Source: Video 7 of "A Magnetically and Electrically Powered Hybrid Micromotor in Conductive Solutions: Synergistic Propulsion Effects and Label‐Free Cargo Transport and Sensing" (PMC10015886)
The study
The authors drive a Janus particle (JP), a polystyrene sphere with one hemisphere coated in Cr, Ni and Au, with a rotating magnet and an AC electric field, and test how it moves and interacts with particles and cells in conductive solutions.

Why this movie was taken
It tests the JP with live human leukemia cells (K562) in 20% PBS, 80% 300 mM sucrose, listed at 100 kHz, 20 V. The chamber is 120 µm high, between two transparent electrodes, imaged with a 20x lens. The JP is probably 27 µm; its metal side looks black. Dyes described: CFDA (green, viability) and propidium iodide (red, membrane not intact). The first frame is grey, the last in colour. Printed labels give the magnet speed (30 rpm) and field settings; the last reads 4 MHz, 20 V, Release. Clock 00:00 to 04:03, apparently min:s. Scale bar 30 µm.

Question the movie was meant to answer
How do JP and cells move relative to each other under each field setting, and does the cells' staining change?

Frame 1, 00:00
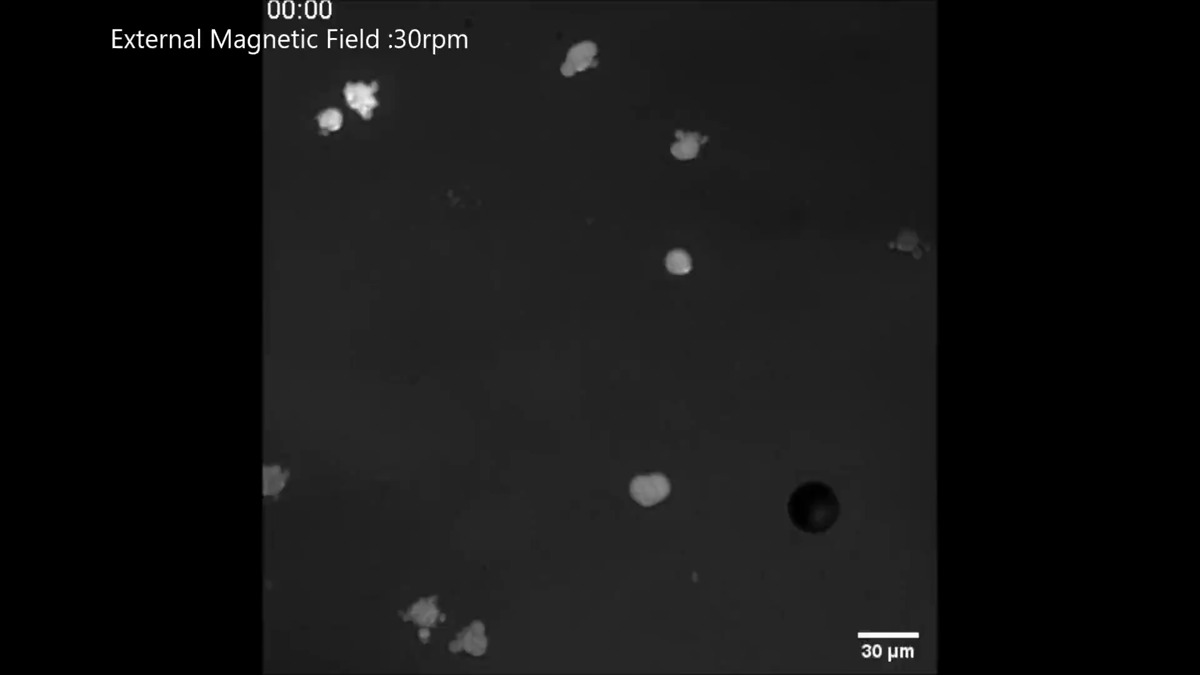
K562 cells are leukemia cells that grow in suspension, so a neighbouring particle can pull or push them without first breaking adhesions. Each has a thin insulating membrane around conductive cytoplasm. At low frequency the membrane shields the interior, so in a conductive medium the cell is pushed toward weak field; at higher frequencies the field reaches the cytoplasm and this push weakens or reverses. With the roughly 11 mF/m² membrane capacitance of another leukemia line (PMC5991112), a rough estimate puts any reversal in 20% PBS near 1 MHz, so 100 kHz probably favours weak-field sites. The Janus particle, steered by the magnet, should distort the field and create both strong and weak sites; the experiment asks whether it can capture, carry and release cells, and whether their membranes survive. Live cells cleave CFDA with esterases and retain the product; propidium iodide enters only damaged cells.

Now only the 30 rpm magnetic field is labelled, and the particle sits alone, about 80 µm centre to centre from the nearest cell, so nothing is captured. About ten cells lie scattered. One is smooth and round and a larger one is bilobed, perhaps dividing or a doublet, but most carry surface blebs, suggesting stress or early apoptosis before any labelled electric field. The cells differ in brightness, possibly in retained dye, but this grey frame cannot separate the two dyes or establish viability.

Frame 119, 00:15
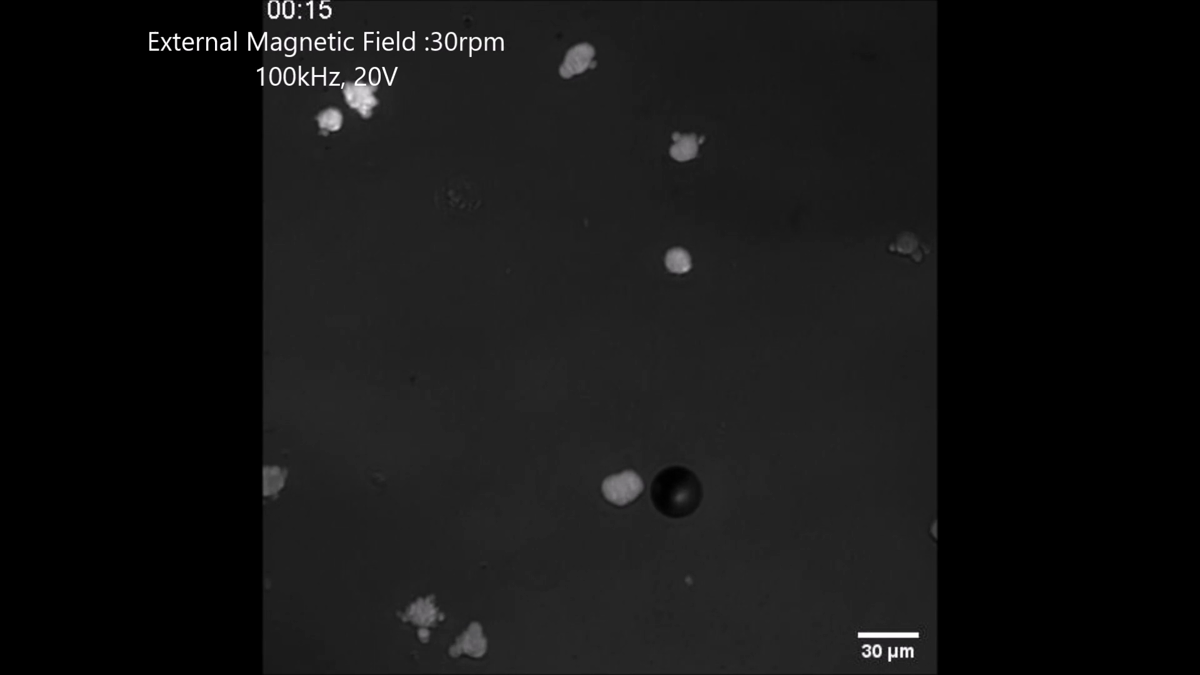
The rotating magnet drives the Janus particle toward the bilobed cell, and the cell yields before they visibly touch. The particle travels about 65 to 70 µm, its changing face showing that it turns as it goes, so it is probably rolling along the chamber floor. The cell moves about 14 µm in the same direction and turns slightly, while distant cells barely shift, so the disturbance is local rather than a chamber-wide flow. Most of this displacement comes before the 100 kHz, 20 V label appears, so water pushed ahead of the particle is the likeliest cause for this non-adherent cell.

The particle is already slowing before the label appears. With the field labelled on, the gap keeps closing gradually to about 4 µm, with no sudden jump, so neither dielectrophoretic attraction nor capture is yet established. The cell keeps its bilobed outline and similar brightness, giving no sign of gross rupture.

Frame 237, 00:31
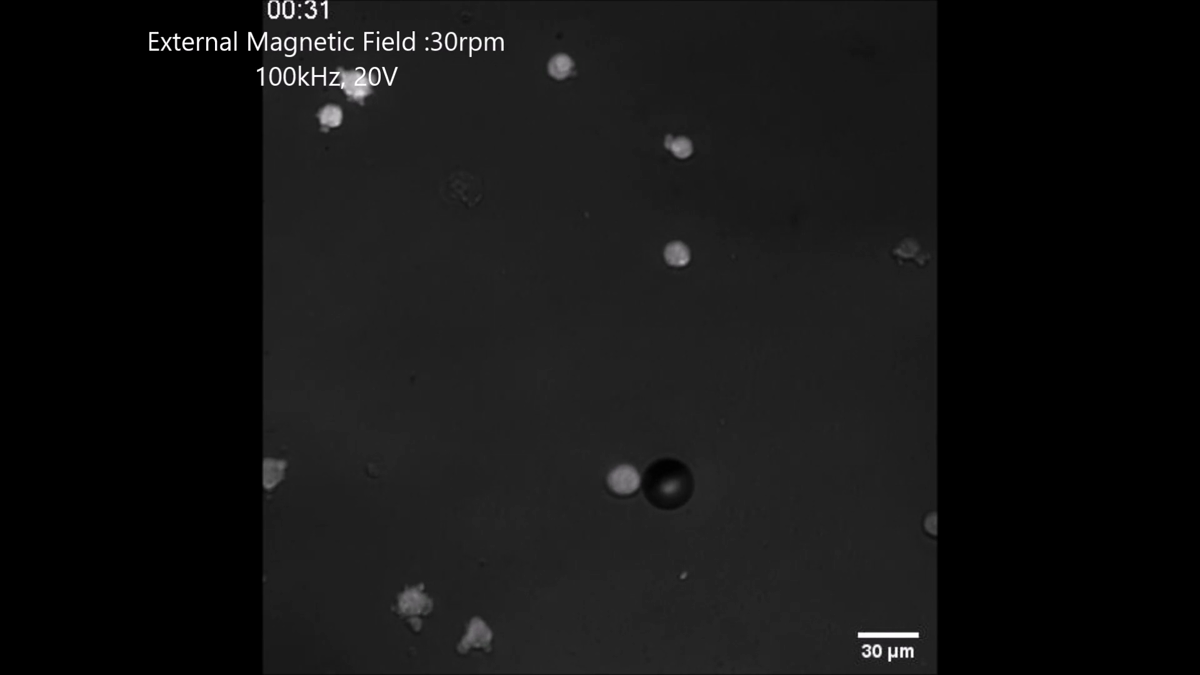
The vertical AC field is probably turning the elongated cells on end. The bilobed cell next to the Janus particle gradually becomes a circle about 17 µm across, and a distant elongated cell changes the same way, mostly by about 00:20. The blebbed cell near it also narrows. A field between top and bottom electrodes polarizes an elongated cell and twists its long axis parallel to the field, so we would now see it end-on. True rounding up is possible, but similar changes in separate cells, including ones far from the particle, favour reorientation. The bilobed cell has therefore probably not fused or finished dividing.

The particle closes the remaining gap and stays against this cell as its profile narrows, their centres moving from about 26 to 22 µm apart. Apart from a small drift shared with other cells, the particle does most of the approaching. Contact without pushing the cell away fits weak dielectrophoretic attraction, but slow magnetic rolling could also cause it; capture needs the cell to follow when the particle moves off. Its brightness and smooth edge give no sign of rupture.

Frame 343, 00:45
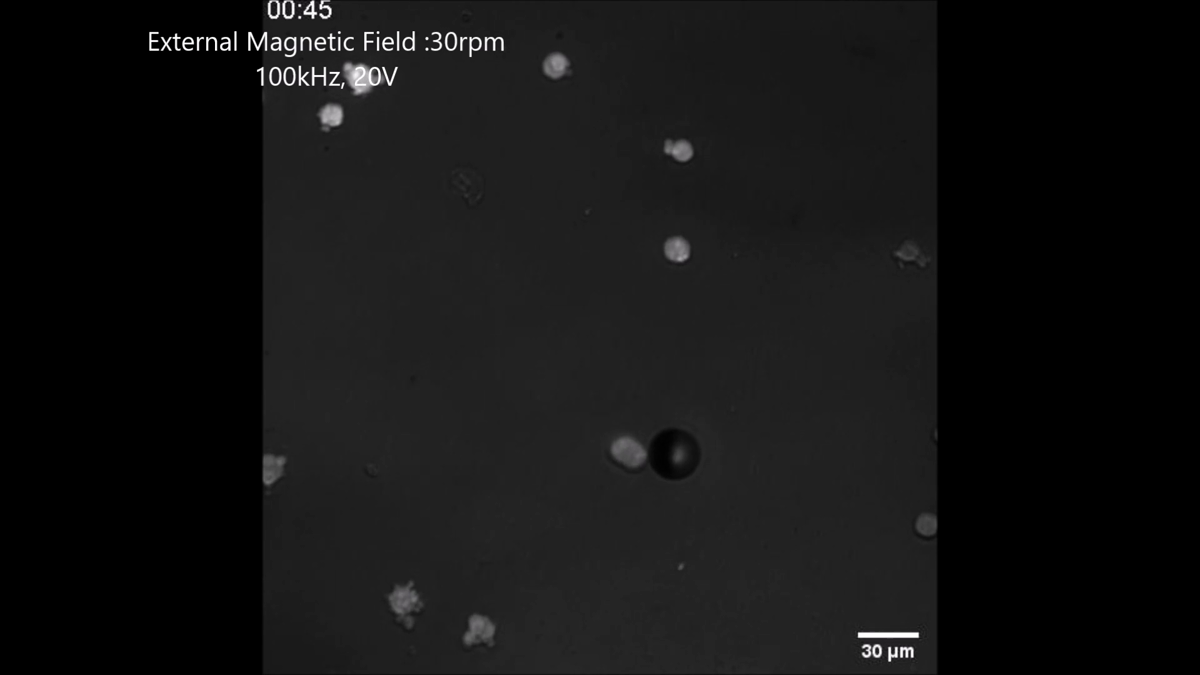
The Janus particle now appears to have captured the cell. As the particle moves off sideways, at right angles to the line joining them, the cell goes with it. Both cover about 14 to 15 µm, mostly after 00:36, and their centres stay about 22 µm apart. Most other cells shift less than 5 µm, in varied directions, so chamber-wide drift cannot explain this. A particle merely pushing would leave a cell at its side behind, so an attractive force is likely, probably dielectrophoresis. It need not mean that the cell seeks strong field: an intact membrane at 100 kHz in this conductive medium should drive it toward weak field, and a conductor polarized by a vertical field has weak field at its sides. Nonspecific sticking or dragged water could contribute.

From about 00:41 the cell also regains an oblong outline, about 19 by 14 µm, tilted toward the particle. This strengthens the earlier end-on reading over true rounding. The distant rounded cell stays round, so the particle's distorted local field, or its rotation, probably tips this cell out of vertical alignment. Electrical stretching is possible too. The cell keeps its brightness and smooth edge, with no sign of gross rupture.

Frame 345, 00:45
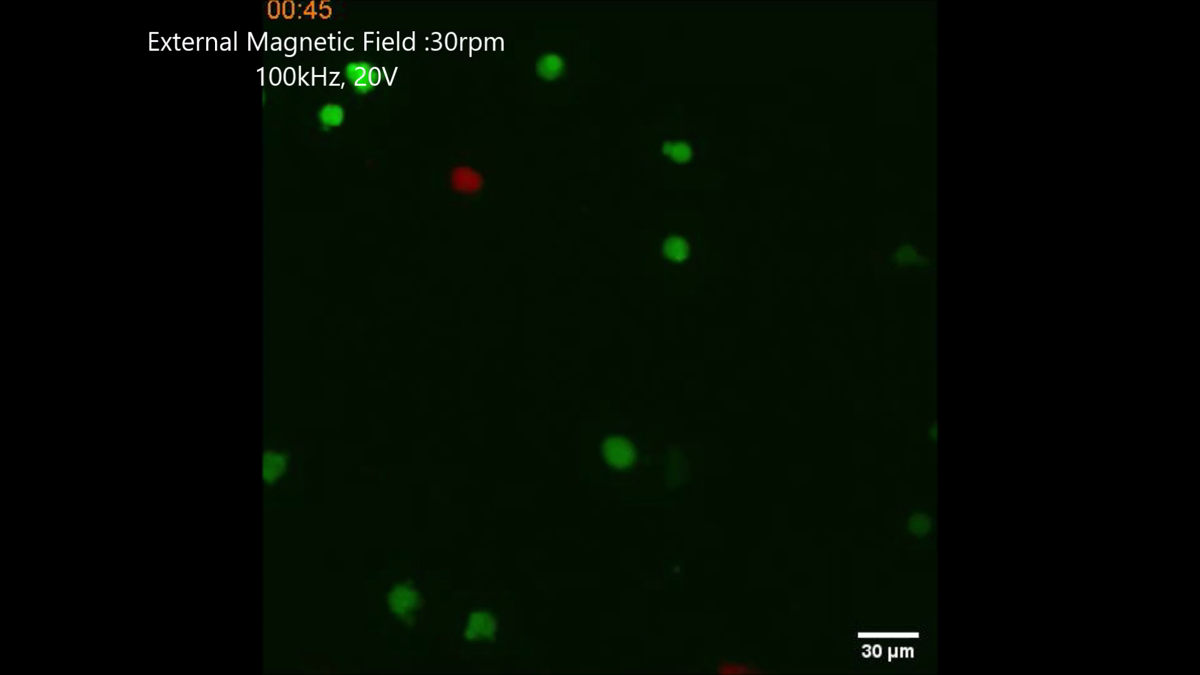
The captured cell is still metabolically active with an intact membrane: it holds a clear CFDA signal and shows no detectable propidium iodide, so its esterases have worked and it has kept the product. The clock is unchanged, so this is a switch from grey imaging to fluorescence, not sudden staining.

The blebbed cells also retain CFDA and exclude propidium iodide. They may be stressed or in early apoptosis, but their membranes have not failed. The pale, ghost-like cell about 170 µm from the particle is propidium iodide-positive, as is one at the lower edge. The ghost has probably lost its contents, exposing its nucleic acids to dye, and its distance argues against injury by the particle's local field. Without fluorescence before the field, we cannot date these deaths.

The cell is still captured. The particle now shows only as a faint half-disc with its straight edge toward the cell, probably its uncoated hemisphere; the dark metal hemisphere would then lie against the cell. Taken to the centre of the whole sphere, the spacing is still about 24 µm, close to contact. Cell and particle shift about 5 and 8 µm between the two views, more than most free cells, so a few seconds may have passed unrecorded.

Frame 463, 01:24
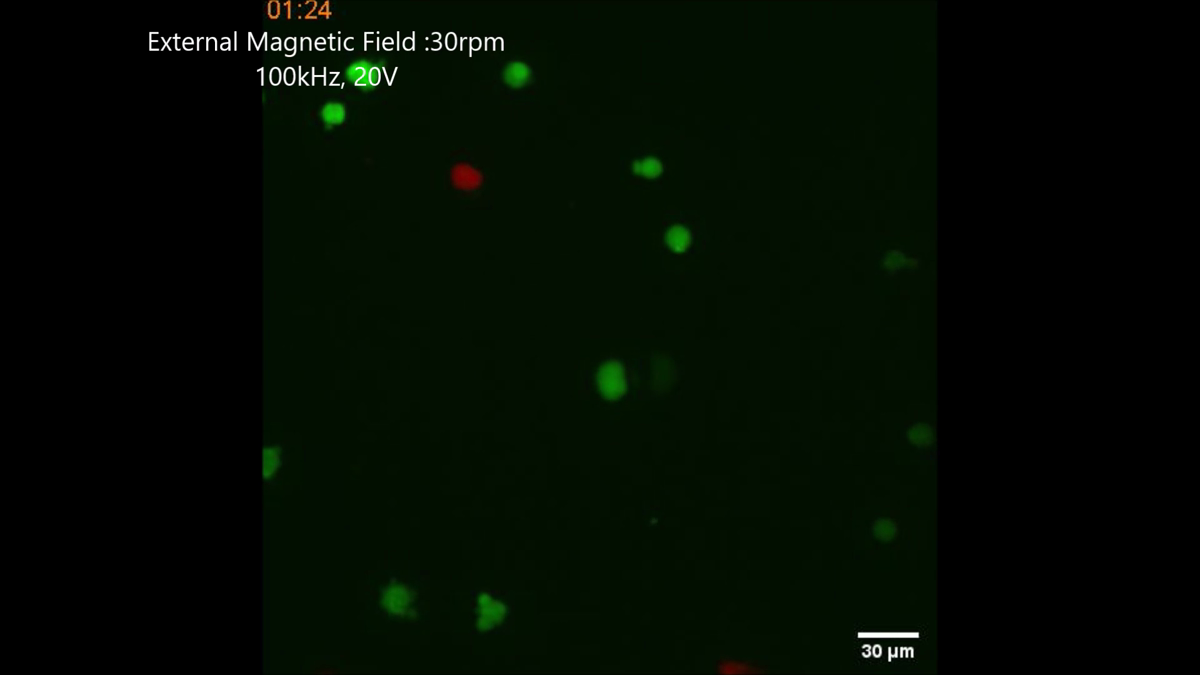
The captured cell is still being carried under the 100 kHz, 20 V setting. The Janus particle leads at first; after about 00:56 the cell follows in two steps with a pause near 01:06 to 01:14, covering about 36 µm while their true centres stay about 20 to 25 µm apart. Other cells move up to about 17 µm, but mostly in different directions, so drift alone cannot explain this. The uncoated half-disc keeps facing away from the cell, which places the cell against the dark metal hemisphere throughout. That one-sided hold favours a dielectrophoretic trap over general stickiness, but a small speck trailing behind the particle also moves about 26 µm its way, so dragged water probably helps.

The cell alternates between round and oblong outlines, and its long axis ends up along the direction of travel. This suggests that the bilobed cell tumbles beside the turning particle rather than being permanently stretched.

The cell retains CFDA and shows no detectable propidium iodide, so capture and transport have not visibly opened its membrane. No other cell visibly becomes propidium iodide-positive.

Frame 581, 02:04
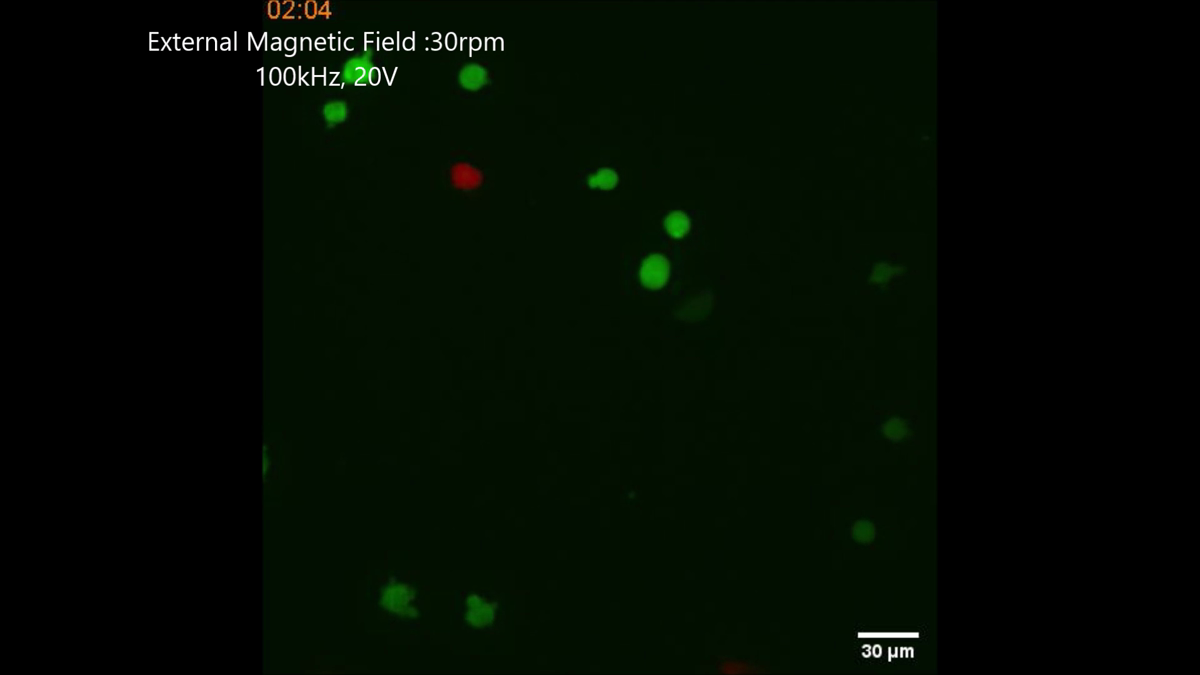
The captured cell stays bound and now swings around the Janus particle as it is steered. Between 01:31 and 01:37 the cell sweeps about 30 µm while the particle moves less than 10 µm, yet their true centres stay about 19 to 22 µm apart, near contact. The uncoated half-disc turns with it and keeps facing away from the cell, so the cell has stayed on the metal side while the magnet changed the particle's heading. In more conductive salt solutions, similar particles hold capsules on the metal side by negative dielectrophoresis, in weak field (PMC12168594), and an intact cell at 100 kHz in this medium probably does the same, although nonspecific sticking remains possible.

Overall the cell travels about 58 µm. Several free cells drift 10 to 23 µm, mostly across its path or partly against it, so drift cannot be carrying it. The ghost cell and one blebbed cell barely move, perhaps because they adhere to the floor.

The captured cell comes within about 21 µm, centre to centre, of a round neighbour near 01:55 but does not collect it; their separation widens to about 26 µm by 02:04. Repulsion between parallel induced dipoles or displaced water could explain this. During the swing the carried cell dims while free cells do not, so it probably lifts out of focus; the CFDA signal then recovers and no propidium iodide appears.

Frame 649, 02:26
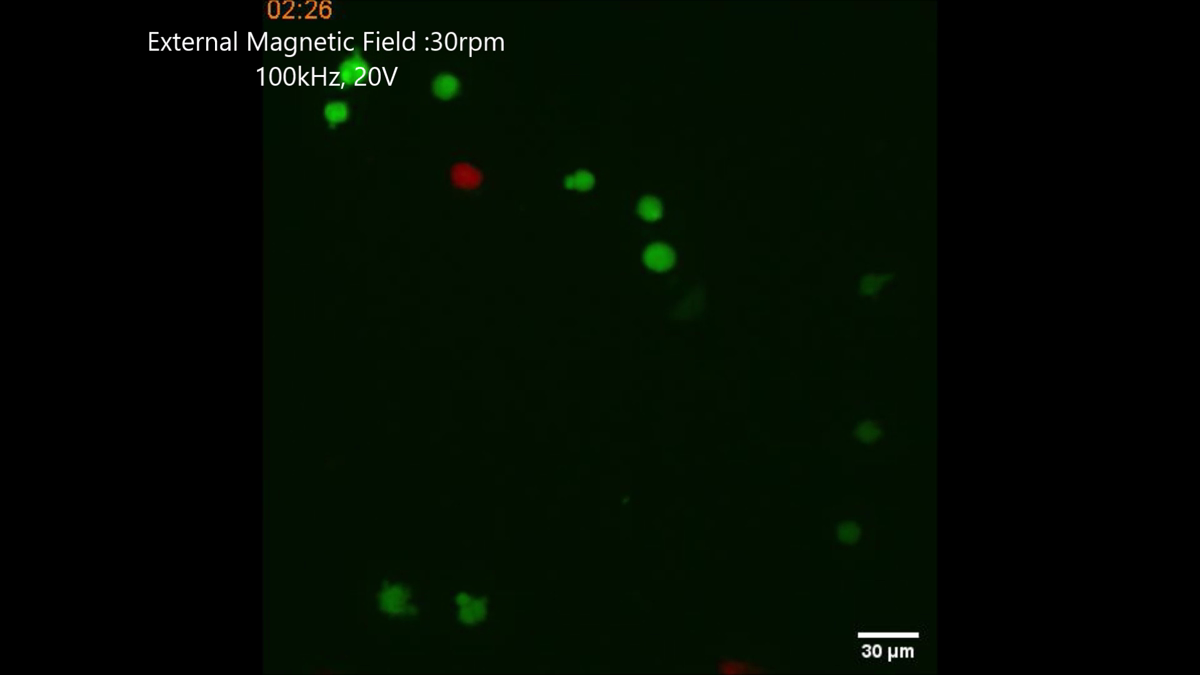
The Janus particle still holds its cell, but mostly turns it in place rather than transporting it. Between 02:08 and 02:12 the cell swings about 15 µm around the particle, which moves only about 5 µm, while their true centres stay roughly 21 to 23 µm apart and the cell remains on the metal side. Afterwards both shift about 8 to 10 µm in the same direction as the free cells, so this later movement is probably drift rather than magnetic propulsion.

The swing brings the held cell to about 20 µm, centre to centre, from the round neighbour, yet the two do not join. The neighbour keeps moving about 8 µm away across the general drift, and the spacing reopens to about 24 µm. This strengthens repulsion between cells polarized side by side, although displaced water could contribute.

The held cell dims, blurs and lengthens during the swing while its neighbours keep their brightness, then becomes bright and round again, consistent with tumbling or lifting rather than dye loss. It retains CFDA, and no additional cell becomes propidium iodide-positive.

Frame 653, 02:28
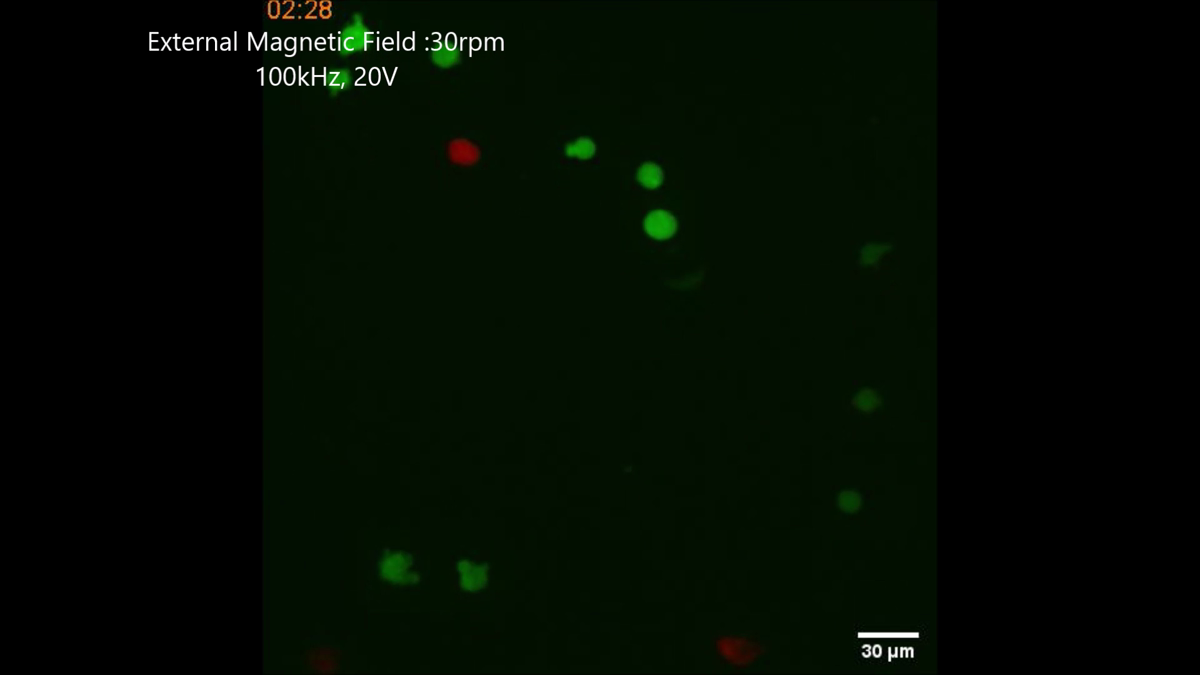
The Janus particle still holds its cell, and the cells hardly move relative to one another over these two seconds. Nearly the whole group shifts together by about 15 to 16 µm, including widely separated and blebbed cells, so a move of the viewed area is likelier than cargo transport or flow. The ghost and the lower propidium iodide-positive cell shift less, about 12 and 9 µm, probably because the two dyes were recorded at slightly different times during that move and because the lower cell was cut off by the edge.

The held cell stays beside the particle and about 25 µm from its round neighbour, which is neither recruited nor pushed visibly farther away. The particle's faint half-disc becomes a thin crescent, probably as its coated hemisphere turns.

CFDA almost vanishes from every cell at once, then returns, which rules out leakage and points to interrupted imaging. The propidium iodide-positive cell at the lower edge is now seen more fully, and a second, fainter one appears near the opposite end of that edge. Both changes fit the move of the viewed area, which brings new ground into view, so they are not new deaths.

